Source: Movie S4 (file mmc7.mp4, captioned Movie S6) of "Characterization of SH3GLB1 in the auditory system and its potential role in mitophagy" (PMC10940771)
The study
The authors map Sh3glb1 protein in the mouse inner ear and inject one-cell zebrafish embryos with antisense morpholinos against sh3glb1a (a splice blocker, E4I4-MO, or a translation blocker, ATG-MO) or with a control morpholino, then examine hair cells, blood vessels, heart and muscle.

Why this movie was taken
It belongs to a set of three comparing circulation in the caudal vein (CV) in control, E4I4-MO and ATG-MO fish. It is a single transmitted-light view of a living fish, with no fluorescent signal shown. The blue text is the treatment label. Age, frame interval and scale are not given for the movie; many of its 337 frames are repeats (about 58 distinct).

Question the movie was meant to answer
What does circulation in the caudal vein look like in a fish given this injection?

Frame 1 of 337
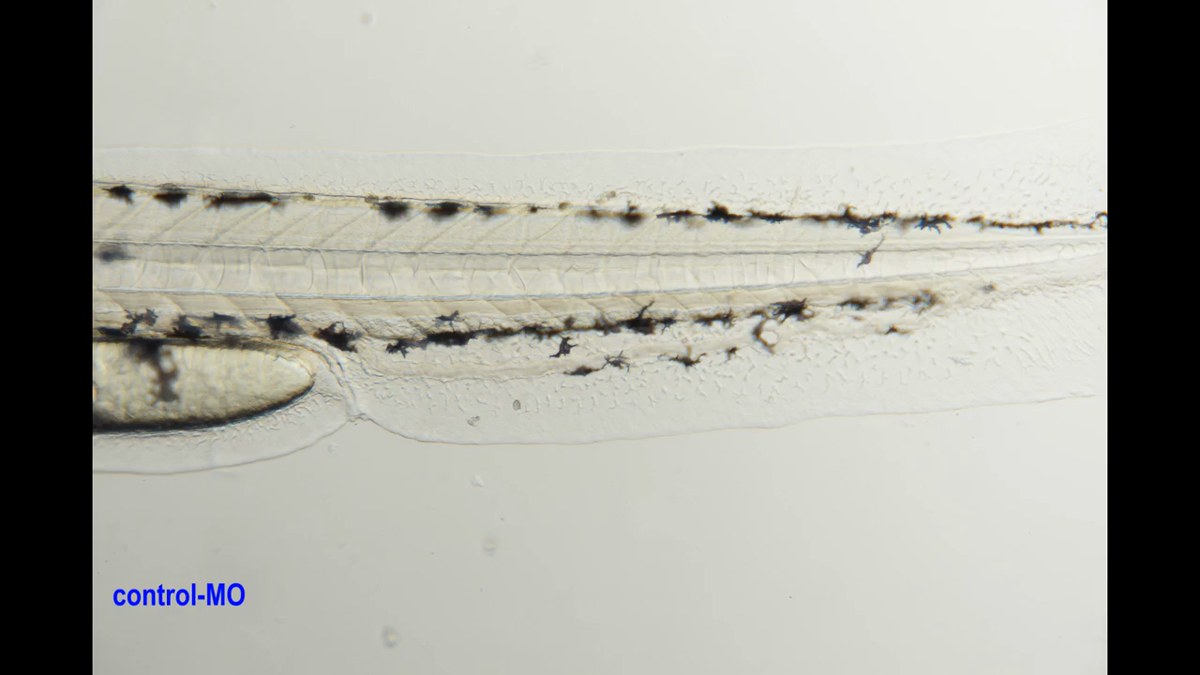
The system is the trunk and tail circulation of a zebrafish larva, probably two to three days old judging by its pigment stripes and remaining yolk extension. In zebrafish, the heart pumps blood tailward through the dorsal aorta, just beneath the notochord; near the tail end it turns into the caudal vein, which carries it back toward the heart. The vein starts as a plexus, and by about 48 hours most cells already take its most ventral branch, while spare loops are removed over the next day (PMC10706262). Flow here therefore reads out heartbeat, open vessels and circulating red cells together.

The morpholino experiment asks whether losing Sh3glb1, a membrane-curving protein linked to autophagy and mitophagy, disturbs that circuit. The label makes this the control baseline. The file's caption names the ATG-MO knockdown, but the tail movie captioned as control is itself labelled ATG-MO, so the captions were probably shuffled and the label is the better guide.

The body has formed well: large vacuolated cells stiffen a straight notochord, oblique boundaries divide the muscle into segments, and the fin fold is thin and smooth-edged. Melanophores spread branched processes along the dorsal and ventral stripes. Behind the vent, the caudal vein runs as a faintly streaked channel along the ventral margin of the pale tissue below the ventral melanophore stripe, with no swelling or pooled blood. One still cannot show whether blood is moving; that needs displacement of cells between frames.

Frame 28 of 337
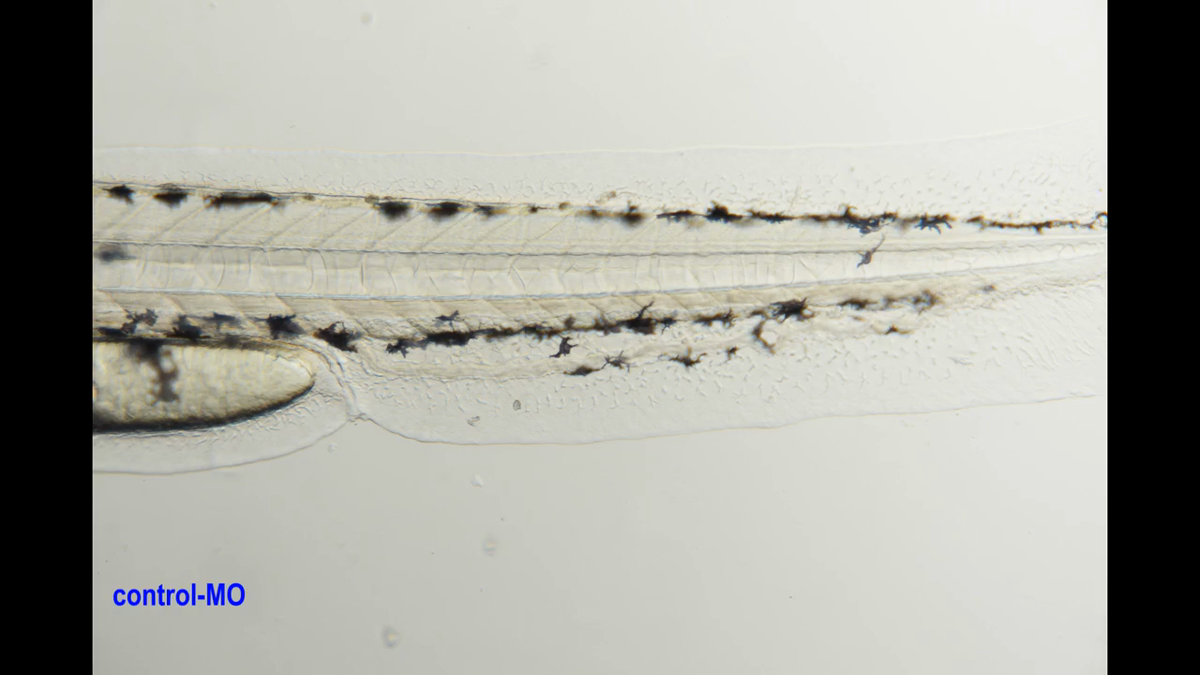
Blood is flowing through the aorta and the caudal vein, while the muscle segments, notochord and melanophores hold their places, probably because the fish was anaesthetised. Just beneath the notochord, the aorta alternates from one new image to the next between distinct grains, which are red cells caught while slow, and faint lengthwise streaks, which are cells smeared while fast. A beating heart would drive such surges.

Along the ventral margin behind the vent, the streaks in the caudal vein are replaced in every new image, so venous blood is moving too. The main streams renew too completely between images to follow one cell. In zebrafish, peak aortic speed is several hundred micrometres per second (PMC1955438), so this is expected.

Slower cells can be followed: in a narrow plexus channel between aorta and vein near the vent, single red cells move headward and down toward the vein. The plexus is thus still draining through side branches as well as its main ventral channel.

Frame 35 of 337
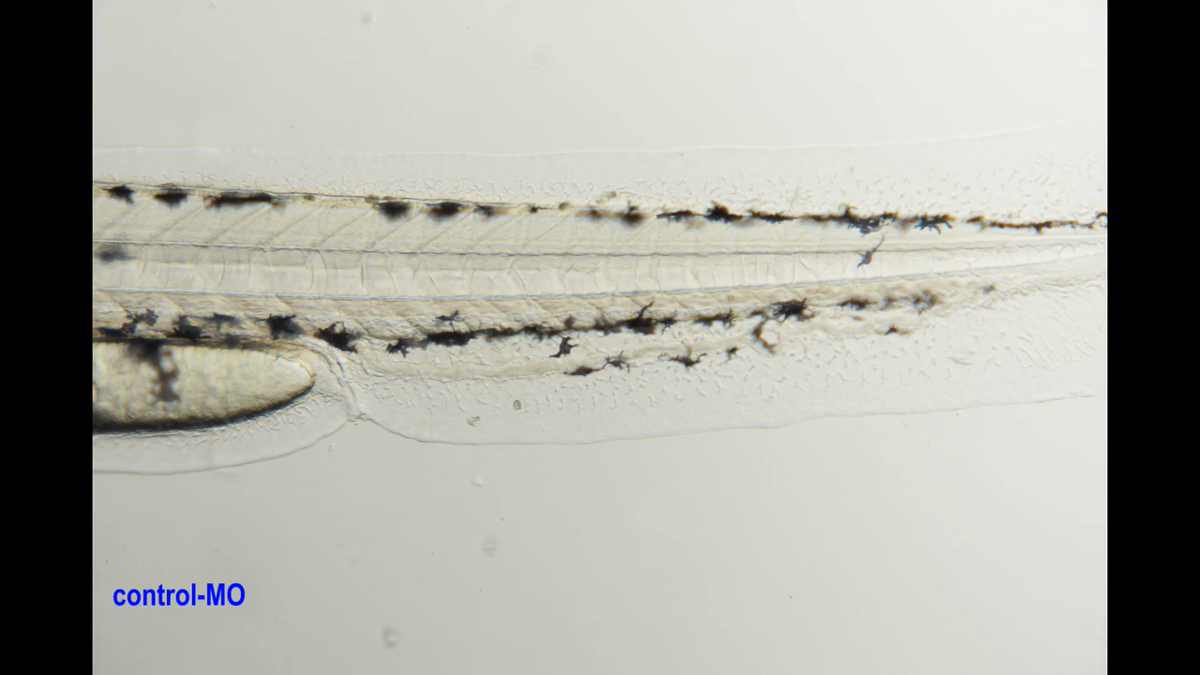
Blood keeps moving in both main vessels. A single new image arrives in this interval, and in it the aorta regains the grain of individual red cells after a streaked phase, while the streaks along the caudal vein change in detail. The notochord, muscle boundaries and fin fold stay as they were, so this is movement inside the vessels and not of the fish.

Between the two vessels, cells in the plexus advance more slowly. One red cell in the narrow channel near the vent moves a little further headward and nears the vein, and another in a lower branch also shifts headward. Their slow pace beside the fast ventral vein fits a plexus in which most venous return has already been captured by one channel.

One step gives no heart rate, but nothing suggests a stall: neither vessel keeps a fixed pattern, and no dark cells collect.

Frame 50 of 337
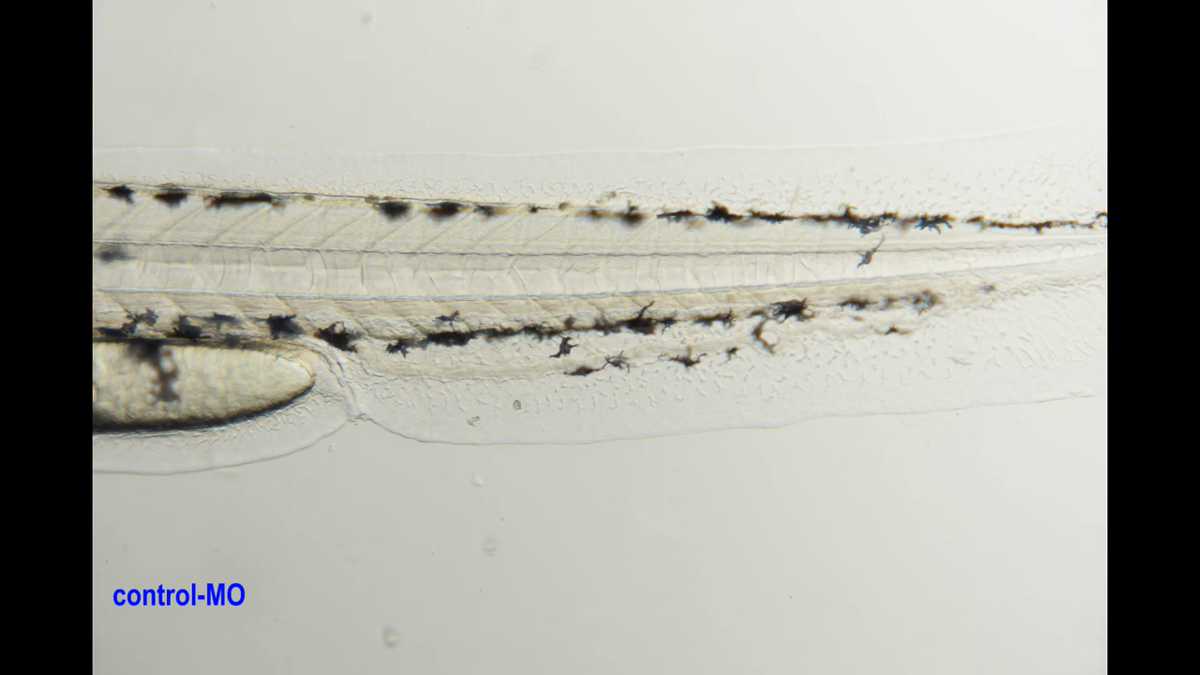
The larva's blood is moving through three parts of the circuit. In the aorta the red cells are grainy at first and more smeared by the end, consistent with flow speeding up within a heartbeat. The caudal vein carries a different streak pattern in each new image, so venous return is also continuing, and it keeps its width with no packed cells.

Over the muscle segment next to the vent, a red cell leaves the dorsal longitudinal vessel and starts down an intersegmental vessel toward the level of the aorta. Downward flow identifies that branch as an intersegmental vein. In zebrafish, these trunk vessels all begin as aortic sprouts, and about half are later rewired to drain into the vein (PMC6737902). Seeing one already draining means that this remodelling is under way here.

In the plexus, a slow cell continues headward through a lower side branch. The muscle, notochord and melanophores stay still.

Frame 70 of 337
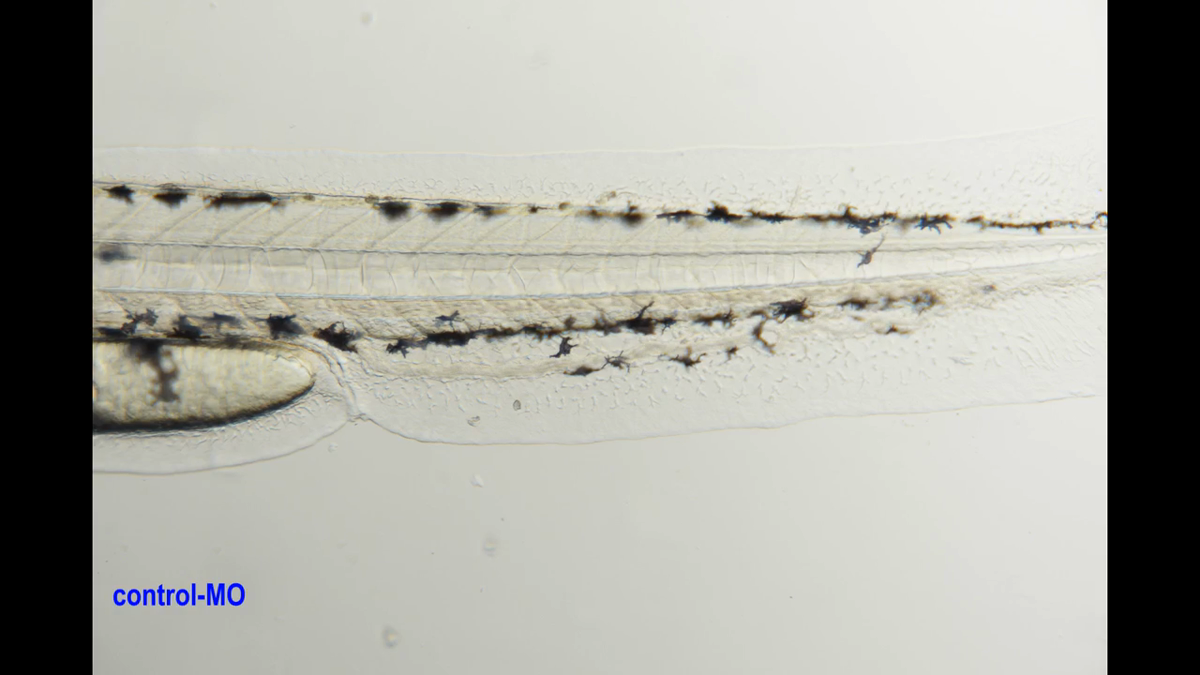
The blood in the aorta moves in pulses. Its red cells stand out as grains, smear into lengthwise streaks, and stand out again by the end, while the notochord, dorsal muscle and melanophores keep their texture. The change is confined to a band of constant width directly beneath the notochord, as expected of a vessel lumen. The most likely cause is the heartbeat: cells smear during each surge and resolve as flow slows.

The caudal vein shows a weaker version of the same alternation and a new pattern in every image. Its blood is therefore also moving and probably still carries some of the arterial pulse after passing the tail.

The red cell that entered the intersegmental vein near the vent is well down the muscle segment by the end, moving steadily though the aorta beside it surges. In so narrow a vessel, resistance and the squeezing of single cells would damp the pulse. The heart rate stays unknown, because only a few images sample each cycle.

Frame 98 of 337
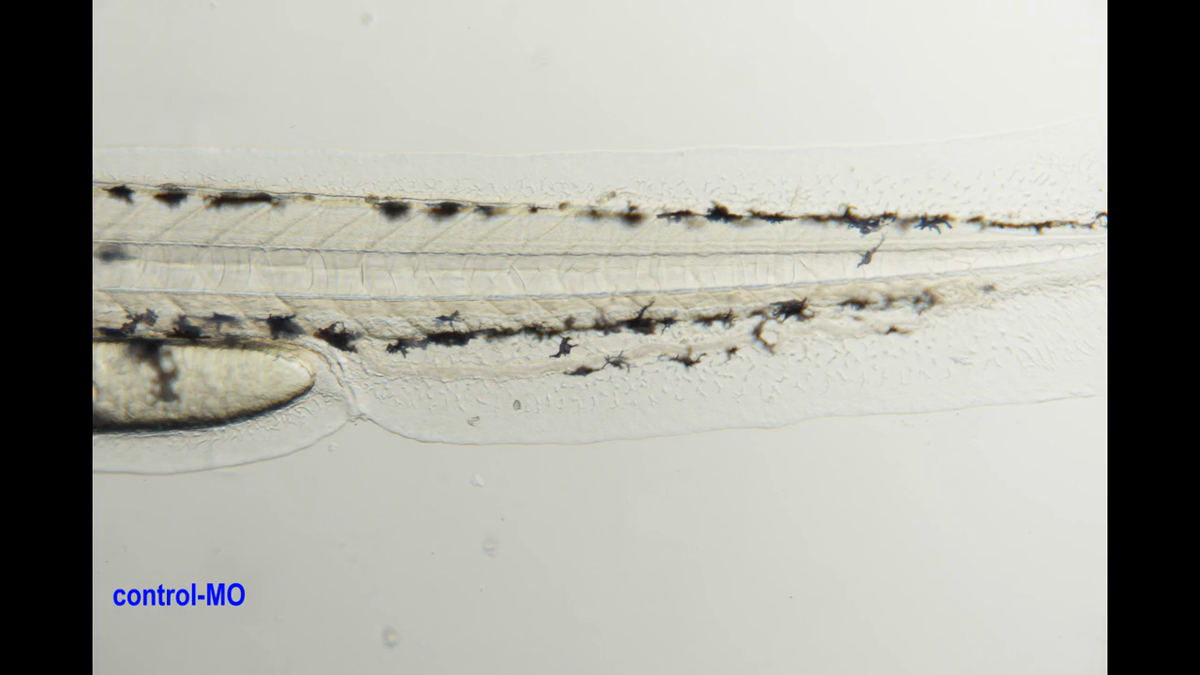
The aortic pulse continues. Red cells are smeared into streaks early on, resolve into grains, smear again, and are partly resolved at the end, so slow phases keep returning between surges. The dorsal muscle, notochord and melanophores do not change with them. The vein grows streakier and coarser roughly in step but less strongly, as expected if part of the pulse crosses the short loop at the tail tip.

Near the vent, the red cell descending the intersegmental vein reaches the lower part of the vessel, and a second cell has started down behind it. These vessels are narrow, so cells pass one at a time; a cell in transit through several successive images marks an open lumen from the dorsal vessel down toward the axial vein.

The caudal vein keeps its width and gathers no packed cells. Arterial inflow, segmental drainage and venous return are all active.

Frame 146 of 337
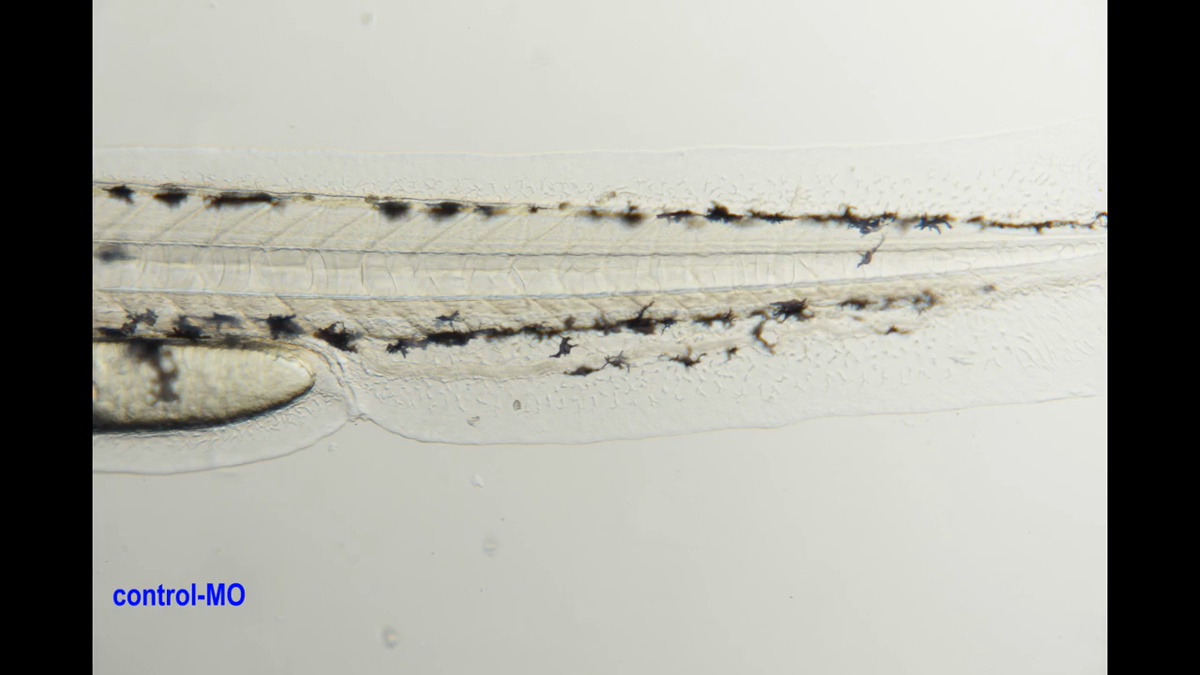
Aortic flow stays pulsatile: the red cells are partly resolved for the first images, then swing clearly between grains and streaks. The early, less decided stretch probably arises because images land midway between fast and slow phases, and need not mean that the heart faltered. The caudal vein keeps renewing its pattern, and a cell in the plexus channel near the vent runs headward and joins it.

Along the trunk behind the vent, one intersegmental vessel behaves differently. A cell in its upper part rises to the dorsal longitudinal vessel, so this branch is an intersegmental artery, fed from the aorta. Two more red cells in the same vessel, one at mid-height and one near the aortic end, come to rest and stay put to the end while aortic blood surges past.

A narrow, low-pressure branch can stall for a while when cells lodge or the pressure across it is small. Which applies here is a guess, but the stall is local: the aorta and vein do not slow.

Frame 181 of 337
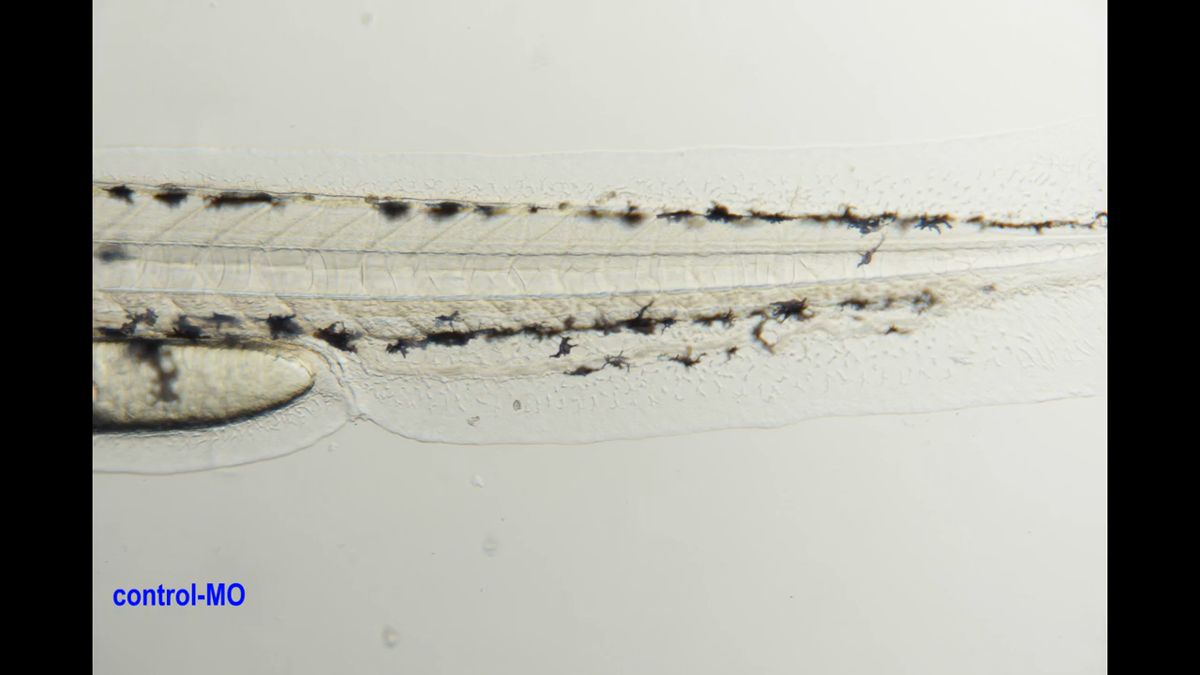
Red cells now complete a crossing between two segmental vessels. The cell that had risen into the dorsal longitudinal vessel moves along it toward the tail and descends in the next intersegmental vessel, which is therefore draining as a vein. An artery beside a vein fits other zebrafish trunks, in which an intersegmental vessel between arteries is likely to be venous (PMC6737902).

Behind it, the two stalled red cells stay where they were in the artery, at mid-height and near the aorta. Blood in the aorta, meanwhile, goes from streaked to grainy and remains fairly grainy to the end, with its pattern replaced in each image. The cells are therefore moving throughout, even where the grain changes little.

The caudal vein also renews its pattern each time and keeps its width. The stall is thus one branch's problem, with no sign of falling output from the heart or of backed-up venous return.

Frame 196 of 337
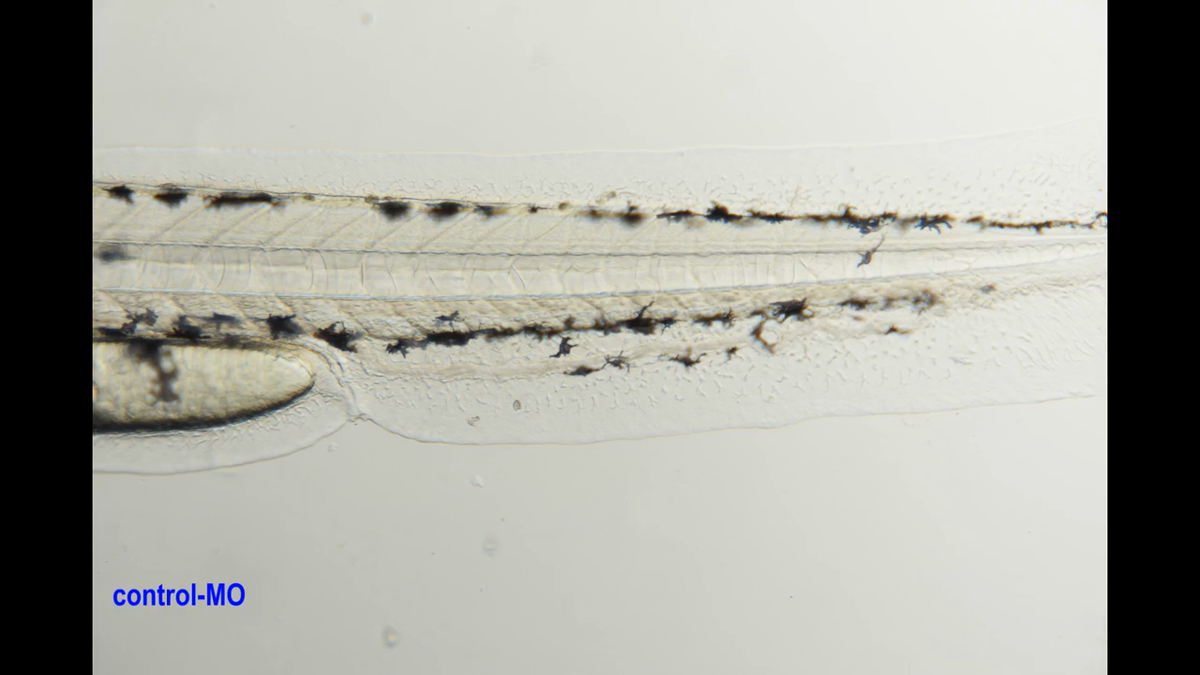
The stalled intersegmental artery starts moving again. The two red cells that had rested at mid-height and near the aorta first creep and then rise together toward the dorsal vessel. Because both start at once, the flow through the branch has probably resumed as a whole, for example because an obstruction downstream cleared or the pressure across it rose. Neither cause is visible.

In the aorta, cells smear slightly and then stand out sharply, again the mark of faster and slower phases of a heartbeat. The band that changes is narrow and sits directly beneath the notochord, as an aortic lumen should, and the muscle below it is unchanged.

Near the vent, a red cell descends the intersegmental vein, so blood rises in one segmental vessel and returns in another within the same interval. The caudal vein renews its pattern and shows no pooling.

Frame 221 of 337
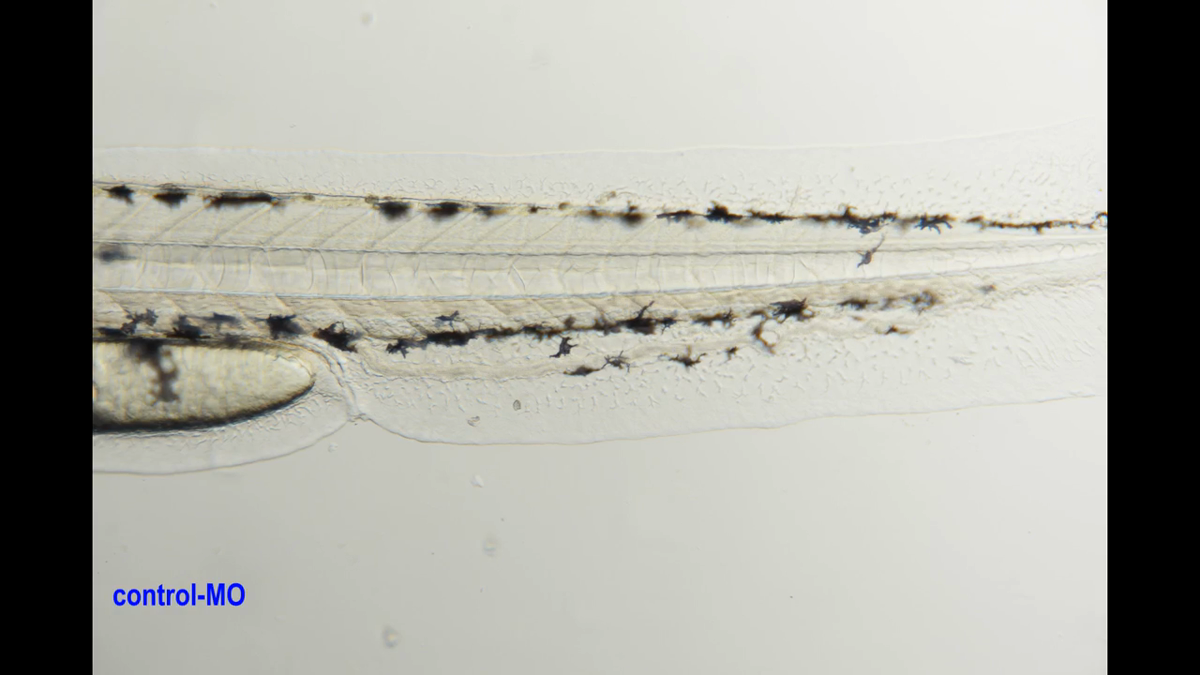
The aortic pulse is plain here: its red cells smear, resolve into grains, smear again and resolve again by the end. The dorsal muscle, notochord cells and melanophores neither shift nor change texture to match, so the alternation belongs to the blood. It repeats about every two new images, so it is sampled barely twice per cycle and cannot give a secure heart rate.

The artery that had been blocked now carries its cells up into the dorsal longitudinal vessel, where some begin to cross toward the neighbouring segment. Its lumen was therefore not permanently closed. A brief local stall with recovery is a normal hazard of vessels only about one red cell wide.

Near the vent, another cell starts down the intersegmental vein. The caudal vein replaces its streaks in each image, keeps its width and gathers no packed cells, so return is keeping up with supply.

